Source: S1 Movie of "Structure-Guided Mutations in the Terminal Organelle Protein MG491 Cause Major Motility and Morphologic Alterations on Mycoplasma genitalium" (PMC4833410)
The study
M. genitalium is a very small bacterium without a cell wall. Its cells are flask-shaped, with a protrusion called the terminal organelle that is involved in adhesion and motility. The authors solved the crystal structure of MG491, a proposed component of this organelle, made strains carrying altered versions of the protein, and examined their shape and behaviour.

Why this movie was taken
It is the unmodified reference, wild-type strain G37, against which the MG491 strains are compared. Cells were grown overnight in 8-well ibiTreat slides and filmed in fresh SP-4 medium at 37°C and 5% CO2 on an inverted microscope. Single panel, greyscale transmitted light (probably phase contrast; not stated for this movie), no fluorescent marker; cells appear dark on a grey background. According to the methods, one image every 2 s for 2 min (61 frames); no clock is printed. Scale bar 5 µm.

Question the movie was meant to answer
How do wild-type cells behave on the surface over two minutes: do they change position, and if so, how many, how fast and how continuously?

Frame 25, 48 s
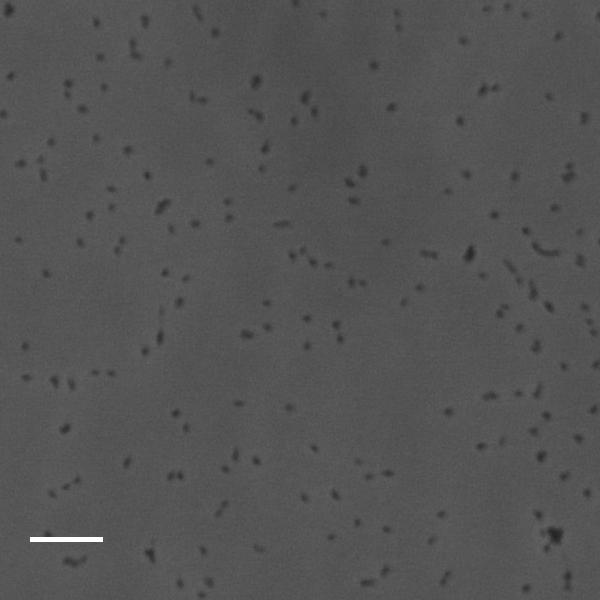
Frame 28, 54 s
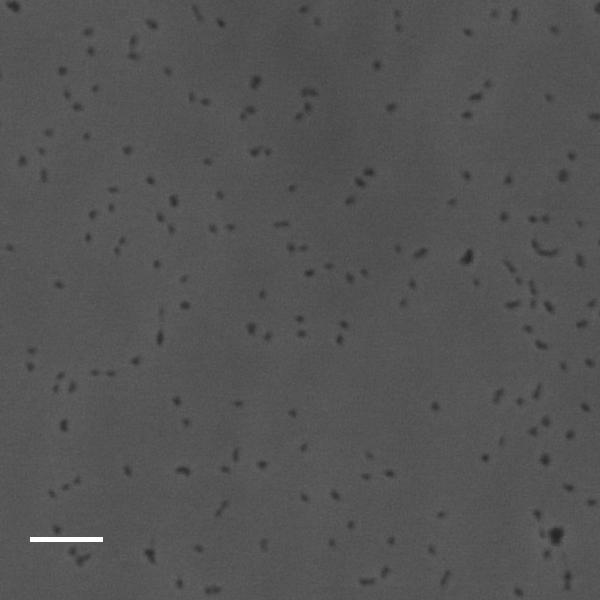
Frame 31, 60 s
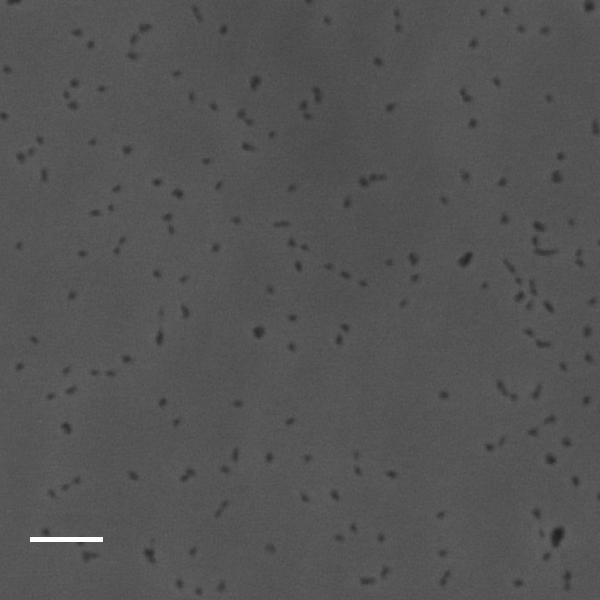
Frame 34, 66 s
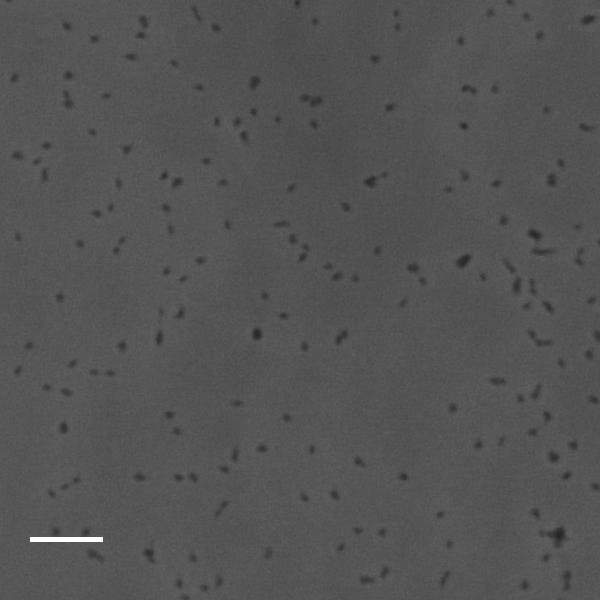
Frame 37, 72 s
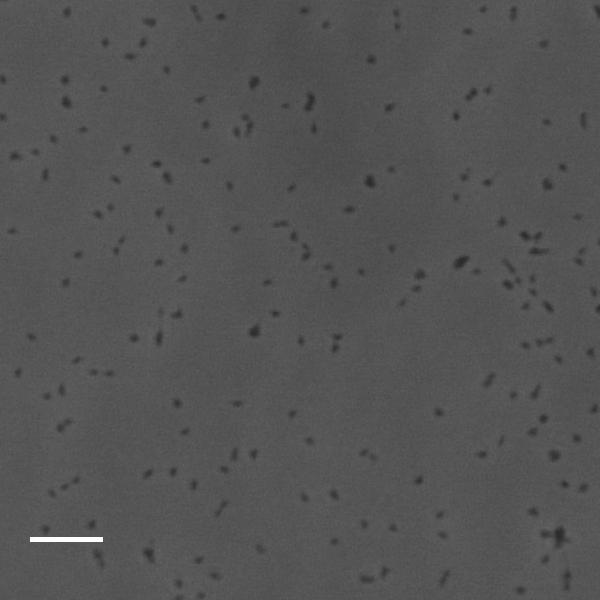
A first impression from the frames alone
A circling cell stops for about 20 s, then resumes the same circle in the same sense and with the same period. Seen: this single cell circles clockwise about twice, returning to the same side near 0, 24 and 48 s. From about 54 to 74 s it shifts only roughly 0.3-0.4 µm, although its usual pace would have carried it most of the way round. By 78-84 s it moves again, still clockwise, and completes a similar circle in about 25 s. No neighbour touches it during the pause; the nearest cells are about 2 µm away. Inference: drive can be switched off and on within one attached cell, while the setting that steers it (perhaps the angle of the terminal organelle) is kept. Drive and steering would then be separable. The summary mentions near-stops only as a statistic, some of them explained by contact; this one is long and apparently unprompted.

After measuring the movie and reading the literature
A circling mycoplasma nearly stops, then resumes circling
A tiny gliding bacterium running in 1 µm circles slowed to about a fifth of its speed for 24 seconds, then abruptly resumed circling in the same direction, size and period; in 18 of 19 comparable pauses the turning direction was kept, but the tightness of the curve was kept less reliably.

Mycoplasma genitalium glides tip-first, and many cells in this wild-type movie run in small circles. The cell the first reader chose is real and was followed in all 61 frames. For 54 s it glides clockwise at 0.12 µm/s on a circle of about 0.47 µm radius, once every 24 s. It then slows about fivefold within one or two frames, averages 0.028 µm/s for 24 s, and within one frame is back at full speed, clockwise, with radius 0.45-0.49 µm and period 24.4 s.

It does not fully stop. It creeps about 0.5 µm, beyond the jitter of immobile cells, along an arc of the same radius. No cell touches it, though a neighbour comes to 1.3 µm just as it restarts.

Two parts of the interpretation could not be tested: whether the motor is turned down, and whether organelle angle holds the steering. A snag of the cell body with the motor running would look the same.

What can be counted is retention. After removing one tracking merge, turning sense is kept in 18 of 19 isolated pauses (17 cells) in the wild-type and complemented strains, and in 11 of 11 when no neighbour is near before, during or after. Wild-type cells turn both ways equally. The complemented strain alone (7 of 8, p = 0.25) and the pooled mutants (7 of 8, p = 0.11) are not significant. Turning does not continue by the clock during a pause; headings fit either no turning or turning by distance, which these data cannot separate.

Three results limit the claim. Cells that never pause keep their sense equally well (42 of 43). Curvature stays within 30% in only 13 of 19 pauses against 62 of 71 no-pause windows, a borderline difference (p = 0.08). Individual cells left straight, changed curvature or reversed. The focal cell's near-perfect return is thus a good example, not the rule. The strain reported as non-motile gave 0 movers in 29 tracks, as it should.

The paper already reports resting periods in 18% of motile wild-type cells, short and unrelated to division. Its Figs 7, 8 and S6 show no tracks. PMC2759538 already calls the terminal organelle both motor and guidance system, citing work on organelle curvature that I could not open. What is left as new is the measurement of sense, curvature and heading across rests: a modest addition.

A labelled organelle filmed faster through a pause would separate lowered drive from a snag.

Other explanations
1. External hold: the cell body snags and drags while the motor stays on. For: creep continues along the arc; onset and release are abrupt. Against: no visible debris or contact. Not testable here; about 35%.
2. Neighbour effect on the restart: another cell comes to 1.27 µm at 78-80 s, just at the restart. A visible gap remains and the nearest cell is about 2 µm away at onset. About 5%. More generally, about half of the other 'isolated' pauses had a neighbour within 1.2 µm shortly before or after; sense retention holds without them (11 of 11).
3. Organelle duplication or division. Non-motile phases at duplication are described for M. pneumoniae (cited in PMC2759538). Against: 24 s is short, cell area unchanged, and the authors say rests seem unrelated to division. About 3%.
4. Swap, focus, drift or repeated frames: frame differences uniform, contrast steady, drift small. Below 2%.
5. Continued motion on a tighter circle: rejected, step speed falls to 0.007-0.044 µm/s.

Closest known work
Nearest opened: PMC4833410 (source). Same: spontaneous short resting periods in motile wild-type cells, seen as regulation of gliding; a higher frequency without the MG200 EAGR box is cited. What is left as new: measured sense, curvature and heading across rests.
PMC2759538 (opened): states that the terminal organelle is both motor and guidance system, citing Burgos et al. 2008 on MG_217 and organelle curvature; Fig 4 plots two-minute wild-type tracks (caption only read); cites M. pneumoniae stopping at organelle duplication and resuming. Differs: no comparison across pauses in the passages read.
Burgos 2008: not found in the open collection, known only by title and citation; it may contain more.
PMC4923136 and PMC8498583 (opened at keyword passages): M. pneumoniae review and force/stepping; nothing matching found.
PMC11984735 and PMC8475190 (opened): nothing matching in returned passages. PMC2045215 unavailable.

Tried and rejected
Tighter circle or swapped cell: rejected. Handedness of the population: no bias in wild type (56 versus 54), but the complemented strain is biased anticlockwise (75 versus 40), and its own sense test is not significant (7 of 8, p = 0.25), nor is the pooled mutants' (7 of 8, p = 0.11).
Against the reading: track 110 left nearly straight (-2.07 to -0.29 per µm); track 31 lost curvature (-1.29 to -0.50); one pause of track 53 was followed by a tighter curve (-1.03 to -2.78); complemented track 136 reversed. In mutants curvature fell in 7 of 8 turning pauses, with no matched control run. Pauses tend to disturb curvature more than no pause (p = 0.07-0.11). Matched no-pause cells keep sense just as well.
Visual check of all 31 isolated pauses: one clear merge (track 228, mass ratio 1.52; the rest at most 1.19). Complemented movie loses focus during some pauses. Two cells contribute two pauses each, so pauses are not fully independent. My pause rate is not comparable with the paper's 18%. Cell elongation (axis ratio mostly 1.15-1.27) was too weak to read organelle angle.

